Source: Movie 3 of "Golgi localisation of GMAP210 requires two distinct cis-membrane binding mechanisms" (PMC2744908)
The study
GMAP210 is a long coiled-coil protein of the cis-Golgi. The authors express truncated and fused pieces of it in cultured human RPE1 cells (immortalised retinal pigment epithelial cells) and use fixed-cell and live fluorescence microscopy to ask how each piece associates with membranes.

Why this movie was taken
It follows both ends of the protein together in a living cell under control conditions, with no drug added; a companion movie uses nocodazole. The cell transiently co-expresses Nter-DsRed (red, amino acids 1-375, the N-terminal domain) and GFP-Cter (green, amino acids 1778-1979, the C-terminal domain). Cells with similar levels of both were chosen. Single merged-colour panel, wide-field microscope, 63x oil objective, 37°C. The movie opens with a text title card. One image every 5 min; the printed clock reads 205 min in the last frame, although the caption says about two hours. No scale bar is visible in the frames supplied.

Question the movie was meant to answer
How are the two end domains distributed relative to each other in a living cell, and does this, or the labelled structure, change over time?

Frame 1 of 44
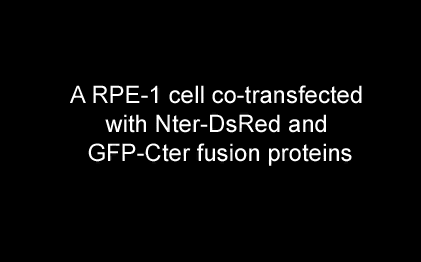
The system is the Golgi apparatus of a human RPE1 cell and the two ends of GMAP210, a long coiled-coil protein on its cis side, where cargo arrives from the endoplasmic reticulum. In cells like this, Golgi stacks normally join into a ribbon beside the nucleus, gathered near the centrosome by dynein moving along microtubules, while membrane constantly passes through. From other work, GMAP210's N-terminus carries an ALPS motif that prefers highly curved, loosely packed membrane such as small vesicles, whereas its C-terminal region contains a GRAB domain that binds active Arf1 on Golgi cisternae. The whole protein could therefore tether vesicles to cisternae.

Here the central coiled coil that links the ends is missing: Nter-DsRed and GFP-Cter are separate polypeptides, so each should go where its own affinities take it. If the ends recognise different membranes, the markers should separate within the Golgi region; if they recognise the same ones, they should overlap. Overexpression, or oligomerisation of DsRed, could itself alter the membranes.

The opening frame is only a title card naming the two constructs. It shows no cell, so the state of the Golgi and the distribution of either domain remain unknown.

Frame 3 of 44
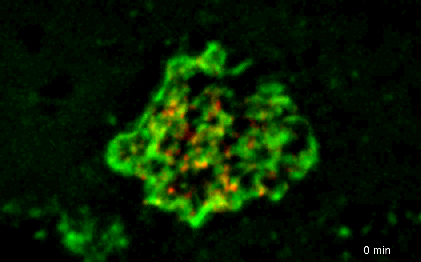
The two ends of GMAP210 occupy the same Golgi but divide it unevenly, as expected if each domain recognises membrane on its own. GFP-Cter marks a compact network of joined, looping ribbons, including an almost continuous outer rim, which fits binding to Golgi cisternae, probably through active Arf1. Nter-DsRed gathers instead in small spots and short patches, mostly within the network; relative to GFP-Cter it is about 2.5 times stronger inside than along the rim. Some spots coincide with GFP-Cter membrane, others lie beside it or in its gaps.

The spots could be vesicles or highly curved tubules and cisternal edges chosen by the ALPS motif: in fixed RPE1 cells, an ALPS probe labelled Golgi regions rich in vesicles of about 30 nm radius (PMC4961469). Clustering of DsRed might also make puncta, and the faintest Nter-DsRed is probably cut to black in this display, so the rim may bind a little more than it shows. Wide-field imaging can merge membranes stacked in depth, so overlap does not prove a shared membrane.

Fainter GFP-Cter structures outside the main network, including a cluster with no visible Nter-DsRed, may be outlying Golgi elements. The cluster lies where the diffuse cytoplasmic GFP-Cter ends, so it may sit at this cell's margin, though a neighbouring cell is not excluded. This is the 0 min baseline, so nothing can yet be said about change.

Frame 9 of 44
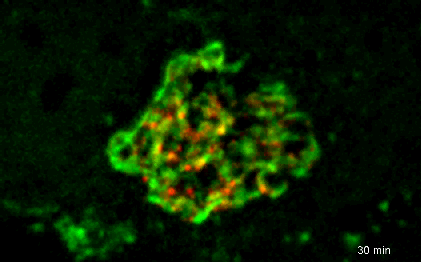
The Golgi keeps its overall architecture for 30 min while its membranes remodel locally, as expected of a ribbon that is held in place but keeps exchanging material. GFP-Cter still outlines the same rim, upper projection and side loop. Inside, the network's gaps and bridges change between 5 min images. Near the lower margin, a curved, hook-like element present from the start persists and encloses a clearer gap, with Nter-DsRed concentrated along its inner part.

Nter-DsRed remains in spots and short patches, some on GFP-Cter membrane and others beside it. Several spots change position or shape, whereas some sites stay occupied, so the uneven distribution is more stable than its individual details. Exchange of protein, vesicle turnover or movement of the underlying membrane could each explain this; 5 min sampling cannot tell them apart.

Nter-DsRed looks stronger relative to GFP-Cter from 20 min, including in the side lobe. At that moment GFP-Cter drops by about a quarter in the Golgi, the outlying cluster and the cytoplasm alike, then partly recovers by 30 min. Display scaling or illumination is therefore likelier than bleaching or membrane release, and new recruitment of Nter-DsRed is not established. The outlying GFP-Cter cluster still shows no obvious Nter-DsRed.

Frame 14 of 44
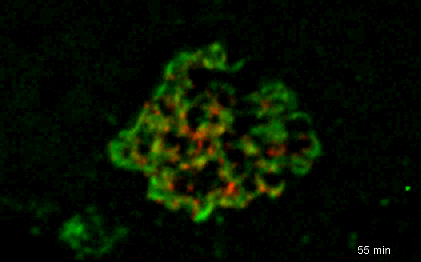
The Golgi holds the same ribbon architecture for another 25 min, so each end domain is sampling a lasting scaffold whose small-scale contents keep changing. GFP-Cter still outlines the rim, upper projection, side loop and lower hook, and several large gaps persist. Nter-DsRed keeps a patch near the centre and another near the lower margin, while smaller spots appear, fade or shift between images. By 50–55 min it also forms a short patch in the side lobe. This would suit vesicles or curved edges that form repeatedly at favoured sites, but moving DsRed clusters could look similar.

The small outlying GFP-Cter elements are less stable: several vanish or shift by 40–45 min, perhaps through transport or by leaving focus.

GFP-Cter dims abruptly at 55 min in the Golgi, outlying cluster and background together, so display scaling or illumination is likelier than release from membranes. The earlier relative rise in Nter-DsRed reverses by 35 min, which argues against steady recruitment.

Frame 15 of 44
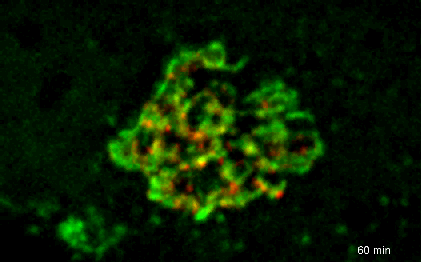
The Golgi keeps its scaffold over these 5 min, while the N-terminal domain is redistributed among small sites on and beside it. GFP-Cter traces the same rim, upper projection, side loop and hook. Nter-DsRed now forms a bright spot at the hook's outer tip, where it was weak at 55 min, and the central patch becomes smaller and less branched. The patch near the lower margin stays in place, though fainter, and the side-lobe patch weakens. Growth at one site alongside loss at others fits local turnover, either of curved membrane or of the protein bound to it. A carrier or DsRed cluster moving along the hook is also possible, since the 5 min gap hides its route.

GFP-Cter brightens again in the Golgi, outlying cluster and background together. This supports the earlier view that its dimming was not release from membranes, and means the small peripheral elements now visible need not be newly formed.

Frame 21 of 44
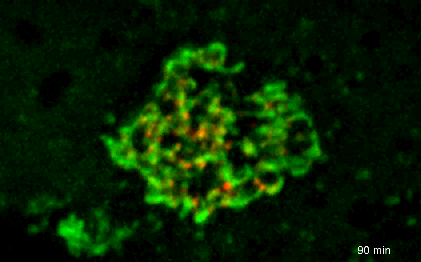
The Golgi remodels its ribbon piece by piece while keeping its position and overall outline, so local membrane rearrangement continues without dispersal. The lower hook curls into a nearly closed loop by about 70 min and keeps that form to 90 min. In the side lobe, a separate upper arm comes to run into the outer rim by about 75 min, enclosing a larger gap. Tubules joining or cisternae bending could produce both changes, though wide-field overlap can make unconnected membranes look joined.

Nter-DsRed does not spread along these reshaped GFP-Cter membranes. Its spot at the hook's tip fades by 75 min, while signal persists on the loop's inner side, and the side-lobe patch weakens. The central and lower-margin patches last throughout, the latter ending as a compact spot. Their persistence favours lasting sites with exchanging contents over freely wandering clusters, but long-lived DsRed aggregates attached to membrane remain possible.

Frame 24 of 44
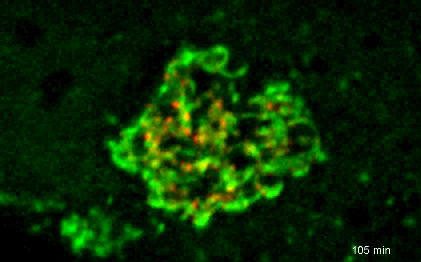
The Golgi keeps its ribbon in place while its membranes continue to bend or break and rejoin locally, and the N-terminal domain turns over at sites within it. The lower loop, nearly closed at 90 min, opens by 100 min and is a short curved stub at 105 min, so its closure was reversible, although its upper arm could simply have left focus. Nter-DsRed along its inner side weakens as well.

The compact Nter-DsRed spot near the lower margin becomes a streak by 95 min, then a broader, dimmer band beside the GFP-Cter rim. Such spreading argues against a rigid, long-lived DsRed aggregate there; exchange of protein or regrouping of small vesicles fits better. Meanwhile spots become distinct along an inner GFP-Cter strut, and the central patch is strongest at 95–100 min, then shrinks.

The outer rim and the outlying cluster remain GFP-Cter-rich with little or no Nter-DsRed, so the two domains keep their different preferences despite this remodelling.

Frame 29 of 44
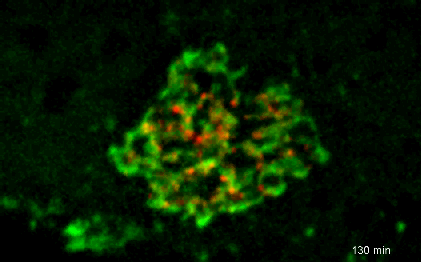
The Golgi keeps reshaping its ribbon within a fixed outline, and the lower loop shows that some of these changes are reversible. From the short stub at 105 min, a curved arm extends again from about 115 min and nearly encloses a gap by 125–130 min. Repeated closing fits flexible tubules or cisternal rims that bend, or break and rejoin, though movement through the focal plane could contribute. At the opposite edge, the curled tail of the upper projection keeps its reach but forks by 125–130 min, sending a thin strand toward the interior, as if a tubule were joining or being pulled out there. By 115 min the side lobe's outer rim is drawn into a thin, straight strand ending in a bright corner, perhaps under tension.

Nter-DsRed again occupies discrete places: a spot appears beside the lower central gap at 115 min and stays near the same GFP-Cter strut to 130 min, while another persists below the upper projection from 120 min. A small spot also sits inside the lateral loop, opposite the side lobe, yet most of the rim remains GFP-Cter-rich. This supports favoured membrane sites with changing occupancy.

Nter-DsRed looks weaker overall at 125 min and stronger at 130 min, but GFP-Cter and background shift oppositely, so display scaling may explain this.

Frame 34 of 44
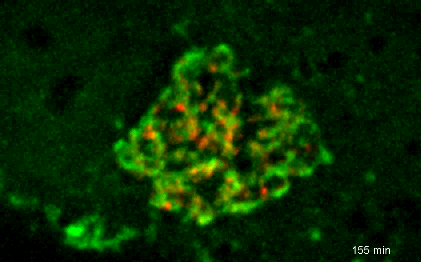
The Golgi keeps its place and outline through 155 min, while the N-terminal domain changes some of the sites it occupies within it. Nter-DsRed builds up into a bright spot at a corner of the lower margin by 145 min and another at the base of the lower loop, where GFP-Cter is weak, and both remain to 155 min. A third grows on the inner strut of the lateral loop, as the small spot inside that loop fades and its gap becomes rounder. The spot beside the lower central gap also weakens, yet one below the upper projection persists throughout. Site lifetimes therefore differ, which fits local vesicle clusters or curved edges forming and dispersing, though moving DsRed clusters remain possible.

A short bar above the lower central gap carries both markers throughout, but Nter-DsRed is richer at one end and GFP-Cter at the other. Neighbouring subdomains or an attached vesicle cluster could produce this, so the domains can lie side by side for a long time without fully mixing.

The forked tail of the upper projection grows thin and faint after 140 min, and the side lobe's outer rim persists as a thin strand. The outer rim and outlying cluster remain GFP-Cter-rich. Diffuse GFP-Cter rises from about 145 min without visible Golgi loss, so display scaling is likelier than release.

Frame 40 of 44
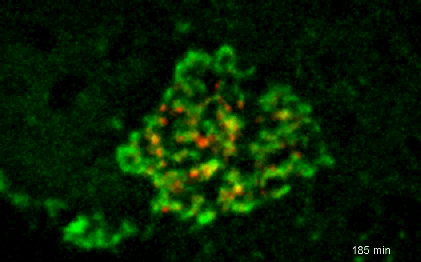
The Golgi holds its ribbon in place through 185 min while parts of its edge come undone, yet the two end domains stay unevenly mixed. The side lobe's thin outer strand breaks up or fades by about 180 min, leaving its corner as a nearly separate GFP-Cter element. The lower loop opens between about 165 and 175 min as its outer arm recedes, leaving a short, apparently separate GFP-Cter segment by 185 min. Tubules may have broken or retracted, but connections could lie out of focus.

The Nter-DsRed spot at the base of that loop is still bright at 165 min and is nearly gone by 180 min, so its loss accompanies or follows the opening; the timing does not show which drives which. The branched central patch of 160–165 min contracts to a compact spot without leaving its place. The inner part of the lateral loop also opens, and small Nter-DsRed spots line its remaining strut. In the bar above the lower central gap, Nter-DsRed still gathers at one end while GFP-Cter dominates the other.

The spot at the lower-margin corner keeps its place as Nter-DsRed dims overall, suggesting a favoured site. Diffuse GFP-Cter falls, rises at 170 min and falls again, supporting display scaling rather than release.

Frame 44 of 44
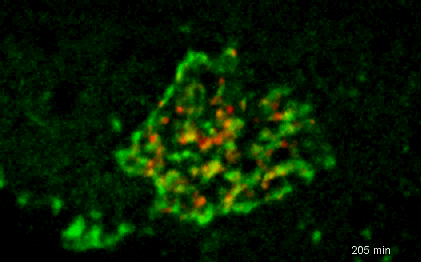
The Golgi ends the movie still gathered in one place, with its ribbon remodelling and its two marker domains only partly mixed. Along the upper flank, the GFP-Cter rim straightens into a thin strand by 200 min, and the curled tail of the upper projection, still faintly visible at 190 min, is lost, perhaps as tubules stretch or retract, or leave focus. The side lobe ends without a continuous outer strand.

Nter-DsRed again changes places within this framework. The lower-margin corner spot is gone by 190 min, while a different spot builds near the middle of the lower margin by 195 min and lasts to 205 min, at about the place occupied around 95–110 min. The central patch stays where it was and broadens into a band reaching neighbouring membrane. In the bar, the Nter-DsRed-rich end fades and the markers look more evenly mixed, so its division was not a fixed property of that membrane. A small Nter-DsRed spot also marks the upper projection's tip at 205 min, so the rim is not wholly excluded.

Over 205 min, neither domain adopts the other's pattern. Separate membrane preferences, perhaps for curved membrane and cisternae, explain this best, but the movie cannot identify the membranes or prove tethering.

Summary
The Golgi of this RPE1 cell behaves as a lasting scaffold whose membranes keep rearranging, while the two separated ends of GMAP210 distribute across it differently. From 0 to 205 min GFP-Cter outlines a compact, looping ribbon, consistent with the C-terminal domain binding cisternae through active Arf1; in a companion movie, GFP-Cter loses half its Golgi contrast within about half a minute of adding brefeldin A, which blocks Arf1 activation. Nter-DsRed stays in spots and short patches on or beside this network, mostly in its interior, as might be expected if its ALPS motif selects vesicles or curved edges.

The ribbon remodels locally without dispersing. A lower hook, present from the start, nearly closes into a loop by 65–90 min, shrinks to a stub at 105 min, nearly closes again by 125–130 min and opens at about 165–175 min. The upper projection's curled tail forks at 125–130 min, thins, and is gone by 200 min. The side lobe's outer rim is drawn into a thin strand by 115 min and is no longer continuous from about 180 min. Some Nter-DsRed sites last for single images or tens of minutes, but a few, including the central patch and the bar, are occupied throughout. Parallel shifts in Golgi and background GFP-Cter suggest display scaling rather than release from membranes.

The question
The movie answers partly. The two domains share one Golgi but overlap incompletely: their correlation within it is about 0.3–0.5, against about 0.1 when one pattern is displaced, and Nter-DsRed relative to GFP-Cter is about 1.6–2.9 times stronger inside than at the rim. This is visible at 0 min (frame 3) and persists at 55, 90, 155 and 205 min (frames 14, 21, 34 and 44). Individual sites and loops change, but neither the Golgi's position relative to the surrounding cytoplasm nor the overall difference between the domains does; there is no progressive mixing or separation. In the nocodazole companion, by contrast, GFP-Cter comes to lie in scattered elements while Nter-DsRed stays mainly in the central remnant. Wide-field depth, 5 min sampling and a merged display that probably hides the faintest Nter-DsRed leave true colocalisation uncertain. One cell, without membrane markers, cannot identify the membranes or demonstrate tethering.

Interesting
1. The lower loop closes and opens repeatedly. Tubules may bend, or join and break reversibly. I am fairly sure of the shape change, but not of fusion or fission, since focus could contribute. Fast three-dimensional imaging with photobleaching of one arm would test continuity.

2. Nter-DsRed holds a few fixed sites. Several places in the interior and one near the lower margin are among the brightest in nearly every image, far more often than chance, while others, such as the lower-margin corner, appear and go, and a mid-margin place is reoccupied after more than an hour. These could be favoured places for vesicle capture or curved membrane; an ALPS probe in fixed RPE1 cells labelled vesicle-rich cis-Golgi regions (PMC4961469). Confidence is moderate, because thick Golgi regions or DsRed clusters could mimic them. A monomeric tag, ALPS mutants, and rapid imaging with ER exit site and cis-Golgi markers would help.

3. The outlying GFP-Cter cluster shows little or no Nter-DsRed throughout. It lies where diffuse GFP-Cter ends, and the nocodazole companion's cell has scattered GFP-Cter elements almost free of Nter-DsRed from its first image, so outlying Golgi elements lacking N-terminal binding sites are plausible. A neighbouring cell expressing only GFP-Cter is not excluded. A plasma membrane marker and Golgi antibodies would distinguish these.

